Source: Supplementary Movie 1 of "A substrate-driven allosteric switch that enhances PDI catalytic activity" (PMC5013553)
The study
The authors characterise small compounds, bepristats, that target PDI, an enzyme that also acts outside cells. In live mice they use a laser to injure small arterioles of the cremaster muscle and test whether the compounds affect the platelet response.

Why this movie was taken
It appears to be the control, without compound (the caption names no treatment; the text indicates vehicle). Mice were 8-week-old C57BL/6J males. Intravital video microscopy combines a greyscale brightfield view of the muscle and arteriole (injured vessels were 30-50 µm in diameter) with platelet fluorescence, apparently the red overlay: anti-GPIbβ antibody conjugated to Dylight 649, infused before injury. Single panel. The methods describe about 30 time points before injury, then about 170 s of recording; the caption says 180 s after injury. No clock or scale bar is visible in the frames supplied.

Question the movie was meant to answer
Does the platelet signal change after laser injury of the arteriole and, if so, where, when and by how much?

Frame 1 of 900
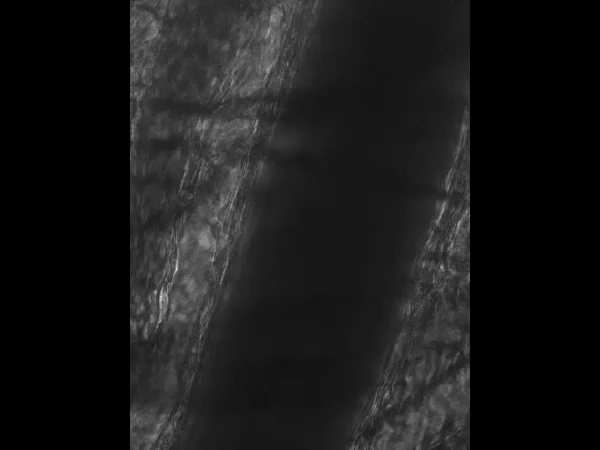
The living system is the microcirculation of a mouse cremaster muscle, where endothelium lines the blood vessels and smooth muscle wraps the arterioles. Intact endothelium normally keeps passing platelets quiescent with nitric oxide and prostacyclin. In other work with this model, laser injury activates the endothelium. Platelets then adhere, are activated largely by thrombin, and recruit more through integrin αIIbβ3. Activated platelets and endothelium also release PDI, whose extracellular activity supports platelet accumulation and fibrin formation. This apparent vehicle control should show the response with PDI uninhibited.

Two roughly parallel channels cross the tissue. Blood, whose haemoglobin absorbs light, probably fills the broad dark one. The narrower, paler channel beside it is bordered by fine longitudinal lines, with a spindle-shaped swelling along its outer edge that may be a wall-cell nucleus. They could be a paired venule and arteriole, but one frame does not settle which vessel will be injured.

The system appears to be at rest: no anti-GPIbβ signal stands out and no platelet mass lies on either wall. Labelled platelets may still be circulating, since fast, scattered cells would be faint; the antibody reports platelet presence, not activation. Flow cannot be judged from a still, and the frame does not show whether the laser has fired.

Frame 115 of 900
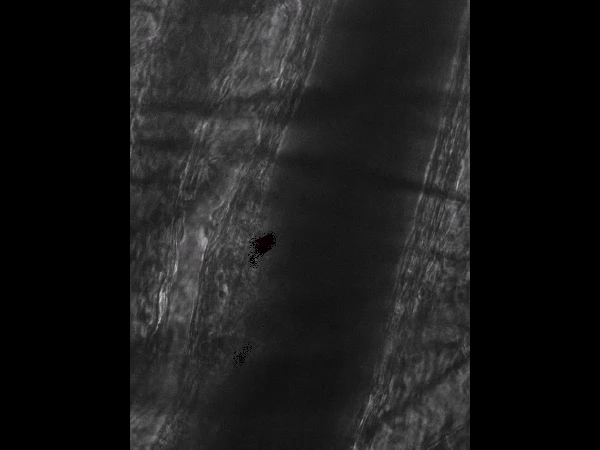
The laser has injured the arteriole, its wall has swollen and constricted, and platelets are only now becoming visible. Between frames 37 and 39, with no flash seen, granular material appears at once along the wall beside the paler channel and bows the wall line outward. That is too sudden for platelets arriving one by one, and the material carries no anti-GPIbβ signal, so it is probably mostly swollen or blebbing endothelium and other wall cells. It then spreads gradually into the lumen, displacing light-absorbing red cells. How far laser ablation disrupts or merely activates endothelium is not known from other work (PMC10231993).

From about frame 43, both walls beyond the injury in one direction move inward and their layers thicken. The lumen there narrows by about a third by frame 81, then partly reopens. Smooth muscle is probably contracting and relaxing, so the broad channel is the likely arteriole. This constriction precedes any displayed platelet signal, so injury itself or endothelial signals are a likelier trigger than platelet thromboxane or serotonin.

Anti-GPIbβ signal first crosses the display threshold near frame 99, as a speck on the luminal edge of the granular material. It becomes a compact patch, with a sparse one farther along. Platelets are thus gathering on the blood-exposed surface, though earlier, sparser ones could be too dim to display.

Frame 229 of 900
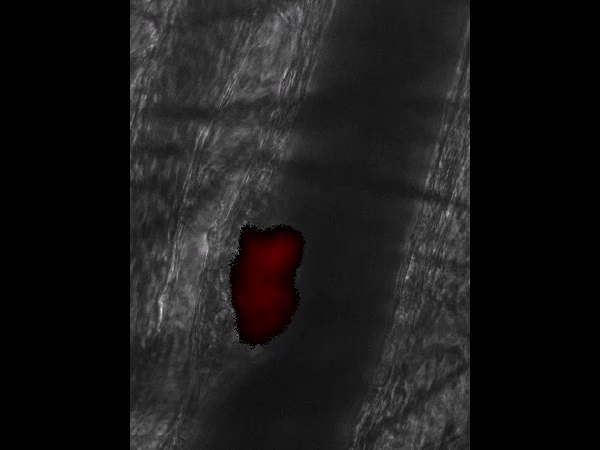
Platelets are accumulating quickly, and separate clusters on the injured wall have become one thrombus. A third anti-GPIbβ patch appears between the first two, and the three then join and thicken into a two-lobed mass. Part of the joining may be platelets between the patches rising above the display threshold. The mass then widens, mainly into the lumen and slightly toward the wall, and brightens within. More platelets are therefore stacking in depth or packing tighter, probably as thrombin, ADP and thromboxane recruit them through αIIbβ3.

The mass shifts along the wall rather than lengthening. Its thin end draws back by about a sixth of the length while the other end advances, so growth stays local to the injury. Platelets may be compacting toward the body or leaving the thin end. A sudden change in the view at frames 179–181, with the tissue moving too, accounts for some of the change in outline, but growth is steady on either side of it.

A wide blood-filled lumen remains beside the mass. The wall beyond the broad end relaxes slightly at first and then holds, so the early constriction is not renewed there as platelets accumulate. Granular material nearest the wall still lacks displayed signal beside this bright mass, which fits injured wall cells.

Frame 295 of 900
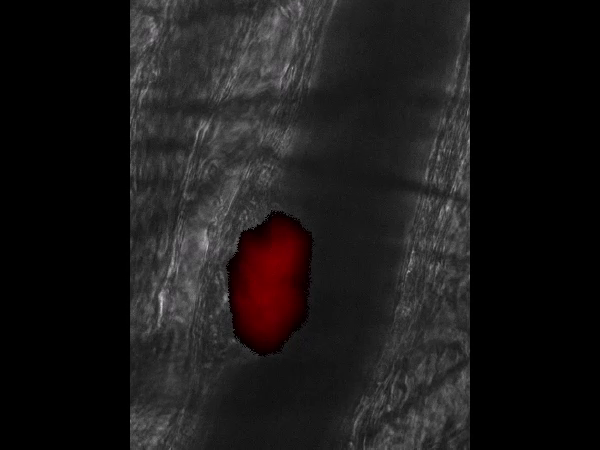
Platelets are still being recruited faster than they are lost, and the thrombus now grows along the vessel as well as into it. The anti-GPIbβ mass extends at both ends and bulges further into the lumen, whereas it hardly lengthened before. Its wall-side edge barely moves, so net gain is mainly on surfaces exposed to blood, where arriving platelets can bind. Because a brighter mass also pushes its blurred rim over the display threshold, part of this spread may be optical.

The interior brightens steadily, the dimmer lobe catches up, and the luminal notch between the lobes fills in. Platelets are probably stacking in depth and packing tighter as αIIbβ3 binds fibrinogen between them. In other work on this model, thrombin drives a dense core while ADP and thromboxane sustain a looser shell; this label cannot distinguish them.

No labelled fragment visibly breaks away, and the wall calibre holds. Blood still fills the lumen opposite, so the thrombus remains non-occlusive.

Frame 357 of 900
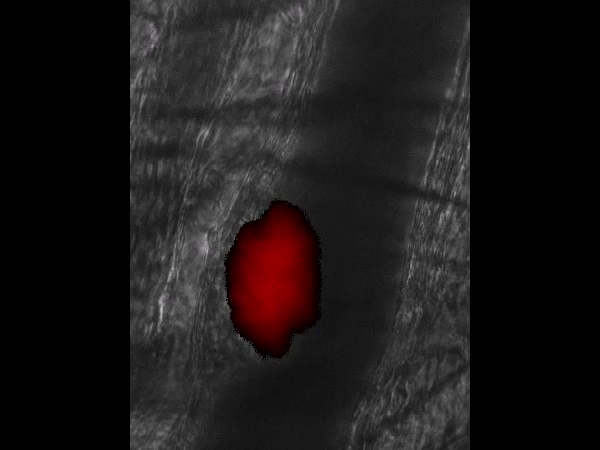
Platelets are still being added faster than they leave, and the thrombus keeps thickening into the bloodstream. Its lumen-facing side advances clearly, both ends extend by similar, smaller amounts, and the wall-side edge barely moves. This supports the earlier view that gain is concentrated where blood delivers platelets.

Recruitment along the exposed face is uneven. A shoulder of platelets builds out near the narrow end, leaving a notch beside the narrower tip. The notch's floor does not retreat, so it reflects faster growth beside it rather than a lost piece. Local flow or uneven ADP and thromboxane could favour binding there, but neither is visible.

Anti-GPIbβ signal also rises throughout the interior. The two bright lobes blend into one core, and the dim wall-side corner fills in partly. Deeper stacking or tighter packing could each explain this. Growth remains non-occlusive: blood still fills the lumen opposite, and vessel calibre shows no clear change.

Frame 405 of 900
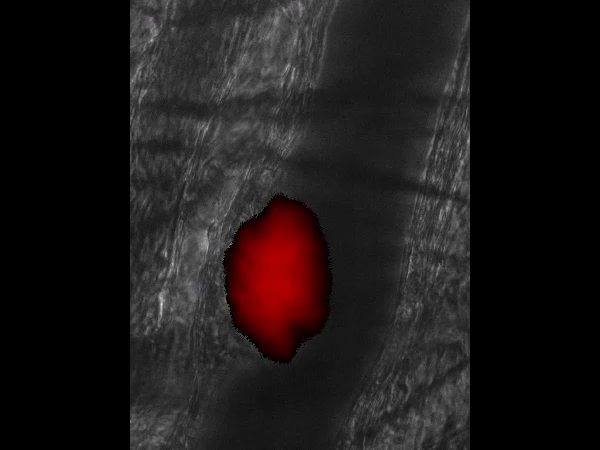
The thrombus is still gaining platelets, and its exposed face is becoming smoother. The lumen-facing edge of the anti-GPIbβ mass advances steadily, both ends extend more modestly, and the wall-side edge stays almost fixed. Net growth therefore remains greatest where platelets arrive from the blood.

The notch beside the narrow tip, which the last note described, now partly fills. Its signal is dim, consistent with a thin or loosely packed layer of newly held platelets, probably linked through αIIbβ3. Slower flow in this recess might favour their capture, though blur from the brighter neighbouring mass could contribute.

The core brightens further, so platelet density or depth is probably still rising, while the dim wall-side corner persists.

Blood still fills the lumen opposite, but the gap narrows as the thrombus bulges. The far wall holds its position, so the gap is closing because platelets accumulate, not because the arteriole constricts there.

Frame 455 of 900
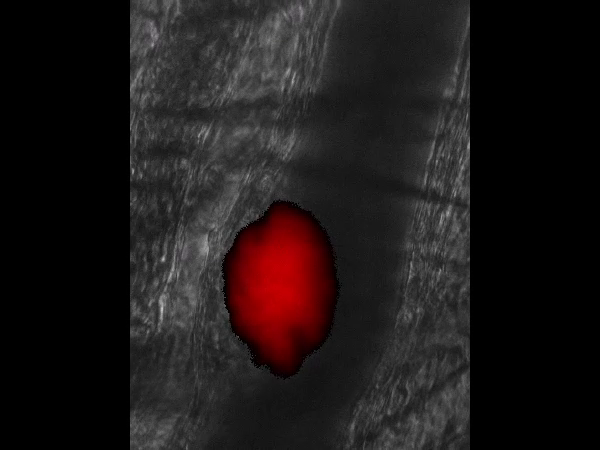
The thrombus is still gaining platelets, but its growth along the vessel is now one-sided. The anti-GPIbβ mass lengthens at the narrow tip and bulges further into the lumen, while its wall-side flank barely moves. The opposite end does not advance; its slight apparent retreat largely matches a small drift of the tissue, so platelet loss there is not established. Platelets may be collecting preferentially on the sheltered downstream side, but the flow direction is not visible.

Beside the tip, dim signal adds a ragged fringe toward the wall and continues to fill the notch. This fits a thin or loose layer of newly held platelets, though blur may widen it. The core brightens modestly and its bright zone spreads, so platelets are probably still stacking or packing tighter.

The far wall still holds its position, so the gap opposite narrows through thrombus growth alone. Blood still fills that gap, and no labelled fragment visibly detaches.

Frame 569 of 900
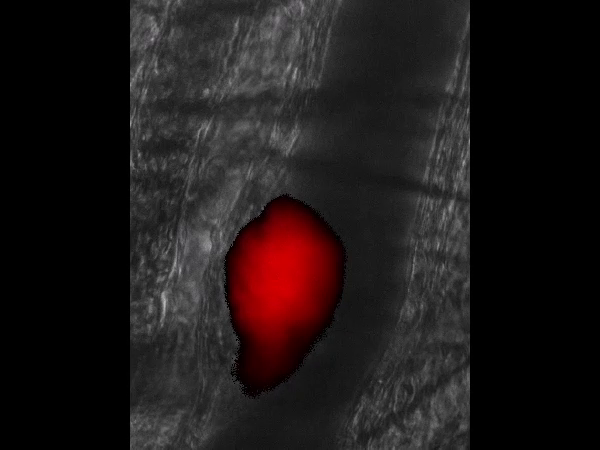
The thrombus reaches its greatest extent and net platelet gain stops, as it is drawn out along the injured wall. Total anti-GPIbβ signal peaks around frame 527 and slips by about 3% by the end, while the displayed area still rises to a maximum near frame 563. The late spread is therefore probably rearrangement of platelets already held, more than new capture.

The narrow tip first broadens and fills the notch beside it. Late in the interval it lengthens quickly into a dim tail beside the wall, leaving a waist on the wall side. Signal falls where the earlier, brighter tip stood as the tail spreads, which fits loosely linked platelets being pulled and thinned by flow. The neighbouring tissue shifts sideways and focus wavers during the fastest lengthening, so movement may contribute. The tail may point downstream, but flow itself is not visible.

The core brightens modestly, then levels off, so stacking or packing there is slowing. The lumen-facing bulge gains a little more, while the opposite end moves only as far as the drifting tissue. Blood still fills the lumen opposite, now about three-fifths as wide as at frame 229, and no labelled fragment visibly breaks away.

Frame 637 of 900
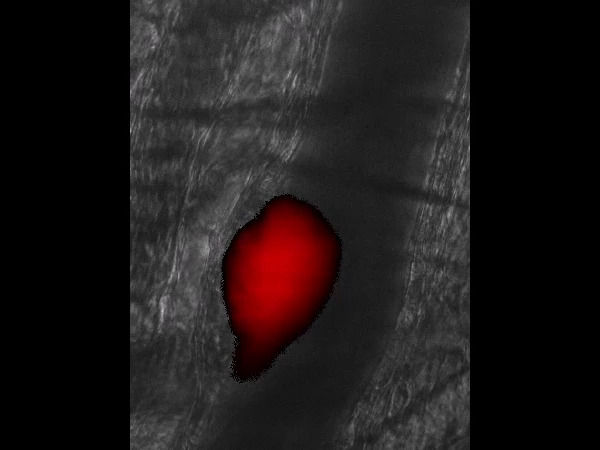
The thrombus has stopped expanding and, for the first time, platelet loss probably outpaces capture. Its displayed area falls by about an eighth and its total anti-GPIbβ signal by about a seventh. The tail described in the last note narrows quickly from its lumen-facing side, then shortens more gradually into a small point beside the wall. Loss from the blood-exposed flank fits shear stripping weakly linked platelets, singly or in small groups, since no labelled fragment visibly breaks away. Contraction pulling the tail back, or thinning below the display threshold, could also contribute. The elongation was therefore transient rather than lasting growth.

Above the tail, the exposed flank recedes into a shallow notch and then becomes a smooth slope. Signal rebounds there only briefly and slightly; the notch disappears mainly because the bulge above it also recedes, so loss has spread from the tail onto the flank.

The core changes unevenly: it dims a little toward the tail and brightens a little toward the broad end, so platelets may be shifting or packing that way. The outermost lumen-facing bulge moves only slightly. This fits a stable, tightly linked core with a labile margin. Blood still fills the lumen opposite.

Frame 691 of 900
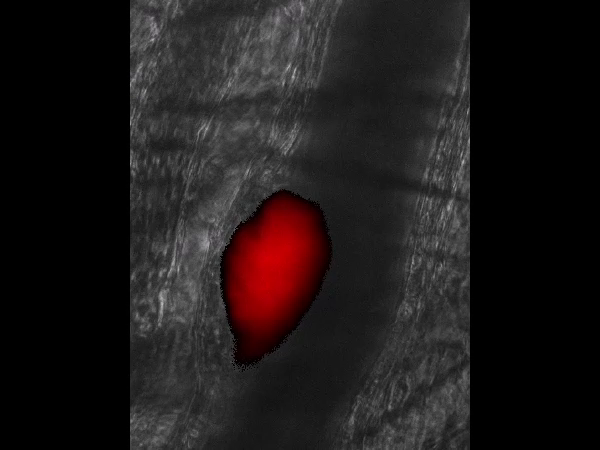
The thrombus keeps shrinking, and platelet loss or retraction now affects its main blood-facing surface as well as the tail and flank. The lumen-facing bulge, which barely moved in the last note, draws back gradually, by more than the tissue drifts, and its shoulder near the broad end flattens. The tail narrows first from its lumen side, then shortens late in the interval, while the wall-side edge stays nearly fixed. The blood-filled gap opposite therefore widens, with no clear change in vessel calibre.

Anti-GPIbβ signal in the core stays bright as the margin recedes. Flow is probably stripping loosely held outer platelets once ADP and thromboxane signalling wanes; a model of this injury explains shrinkage by falling ADP as platelet granules run out (PMC13004377). Alternatively, platelet actomyosin may be pulling the mass tighter, though the core does not clearly brighten as compaction would predict. No labelled fragment visibly leaves, so shedding would be of single platelets or small groups. The anchored, dense core persists, probably held by αIIbβ3 and fibrin, which is unlabelled here.

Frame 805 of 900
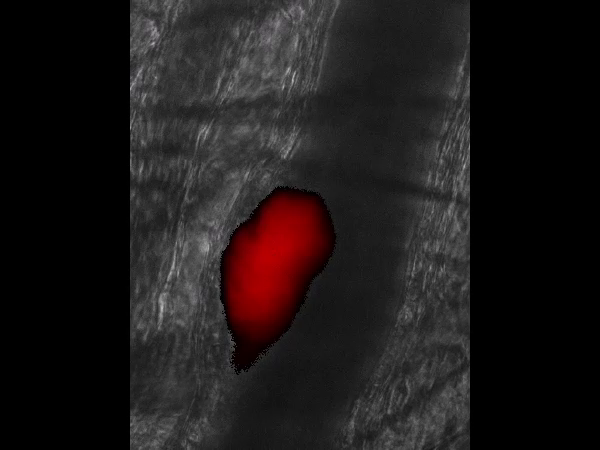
Shrinkage pauses, and the thrombus is reshaped rather than stripped: its displayed area holds nearly constant while total anti-GPIbβ signal falls by about 6%. The flank between the lumen-facing bulge and the tail draws back into a shallow concavity. Meanwhile the broad end, whose shoulder the last note saw flatten, squares off and extends both along the vessel and slightly back into the lumen. Platelets are probably being captured or pushed forward at this shoulder while loosely linked ones leave the flank beyond it. The gain at one place roughly offsets the loss at the other. The thin tail lengthens only marginally, and the wall-side edge holds, consistent with firm anchorage at the injury.

The core dims modestly, more toward the tail than toward the broad end, where signal barely changes. This fits platelets shifting toward the broad end or being lost in depth nearer the tail, and argues against simple compaction. Photobleaching, a focus change or GPIb shedding from activated platelets could contribute, but uniform fading would not push the shoulder outward. No labelled fragment visibly detaches, and blood still fills the lumen opposite.

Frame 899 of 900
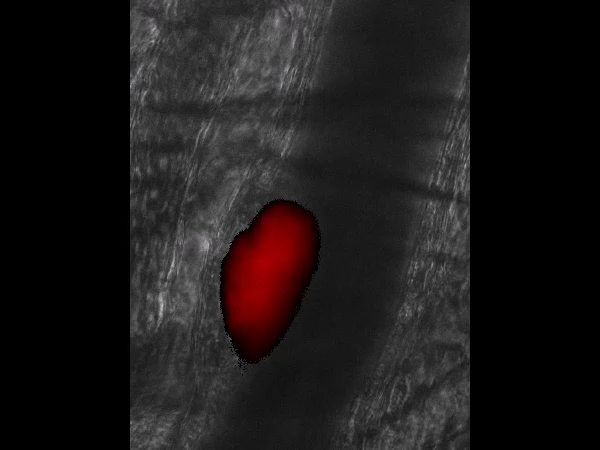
The thrombus shrinks again, and platelet loss or retraction now reaches the broad end that had resisted it. The shoulder, which the last note saw edge into the lumen, advances slightly further until about frame 827 and then draws back clearly. The broad end also recedes along the vessel and rounds off, so that outward push was transient. The flank concavity disappears, mainly because the bulge beside it recedes.

At the opposite end, the tail fades to a speckled remnant, while anti-GPIbβ signal strengthens slightly at its base, rounding the body. A little of the reshaping may therefore be platelets drawing together, but the wall-side outline and its notch stay put, so loss or retraction at the blood-exposed surfaces accounts for most of it.

The core continues to dim modestly. Bleaching or GPIb shedding may contribute, but fading alone would not cause this one-sided retreat. The blood-filled gap opposite widens. The control response thus ends as a substantial, non-occlusive thrombus with about two-thirds of its greatest displayed area, past its peak but not cleared.

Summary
In this arteriole, laser-injured endothelium probably triggers platelet adhesion, then thrombin, ADP and thromboxane recruit more platelets through αIIbβ3. None of these signals, nor PDI, is visible here. At frame 1 the vessel is wide, blood-filled and free of displayed anti-GPIbβ signal. Between frames 37 and 39 granular material appears along one wall, which dates the injury. The vessel beyond it then narrows by about a third, most tightly near frame 81, and partly reopens. Platelet signal first appears near frame 99 on the blood-facing edge of the granular material, and the patches merge into one mass by frame 229. The thrombus then grows mainly into the blood while its wall-side edge stays nearly fixed. Signal levels off and peaks around frames 515–565, when a loose tail extends; by frame 637 the tail and flank are already retreating. Shrinkage pauses around frames 700–830, as the broad end pushes out while the flank recedes, then resumes. Platelet loss, with some rearrangement, probably exceeds capture. At frame 899 a substantial, non-occlusive thrombus remains. In other work, non-occlusive thrombi likewise grow rapidly, shrink and then stabilise (PMC13004377); final stabilisation is not seen here. The frames carry no clock; if 900 frames evenly span 180 s, signal appears about 12 s and peaks about 95–105 s after injury.

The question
Yes, platelet signal changes strongly. It rises from none displayed to a single mass on one arteriolar wall, confined to the injury site. It appears near frame 99, rises steeply through frame 455, peaks in total signal near frame 527 and in area near frame 563, and declines to frame 899. Displayed area grows 1.6-fold and total displayed signal 2.6-fold between frames 295 and 455. By the end, area is about a third and signal about 44% below their peaks. The laser flash and clock are not visible, the display is thresholded, and this is one vessel. In the paper's two treated movies, one vessel (bepristat 1a) gains bright platelet signal early but loses all displayed signal before frame 151, and the other (bepristat 2a) shows only small specks. That contrast fits an effect of the compounds, but three single vessels with possibly different display scales and injuries cannot measure it.

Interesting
1. Granular material appears on the wall in a single step about 60 frames before platelet signal. It is probably swollen endothelium and wall cells, because similar material forms in the bepristat 2a vessel with almost no platelet signal. The order is firm, the identity moderately so. Test with endothelial and platelet labels together, using unthresholded intensities.

2. The arteriole constricts and partly relaxes before platelets visibly accumulate. Both treated vessels also narrow strongly and reopen, one with almost no platelet signal. Injury or endothelial signals are therefore a likelier cause than platelet thromboxane or serotonin. Later, the walls beyond the tail creep closer by about 6% between frames 229 and 455, and those beyond the broad end relax slightly by frame 899. The early narrowing is certain; its cause is not. Measure calibre with platelet depletion or thromboxane and serotonin receptor blockers.

3. The margin and tail turn over while the core and wall-side edge persist (frames 455–899). This suggests a stable core with a weakly linked shell, though sliding or contraction could contribute. Confidence is moderate. Test with P-selectin and fibrin labels, photoactivated platelets, flow measurement and myosin inhibition.

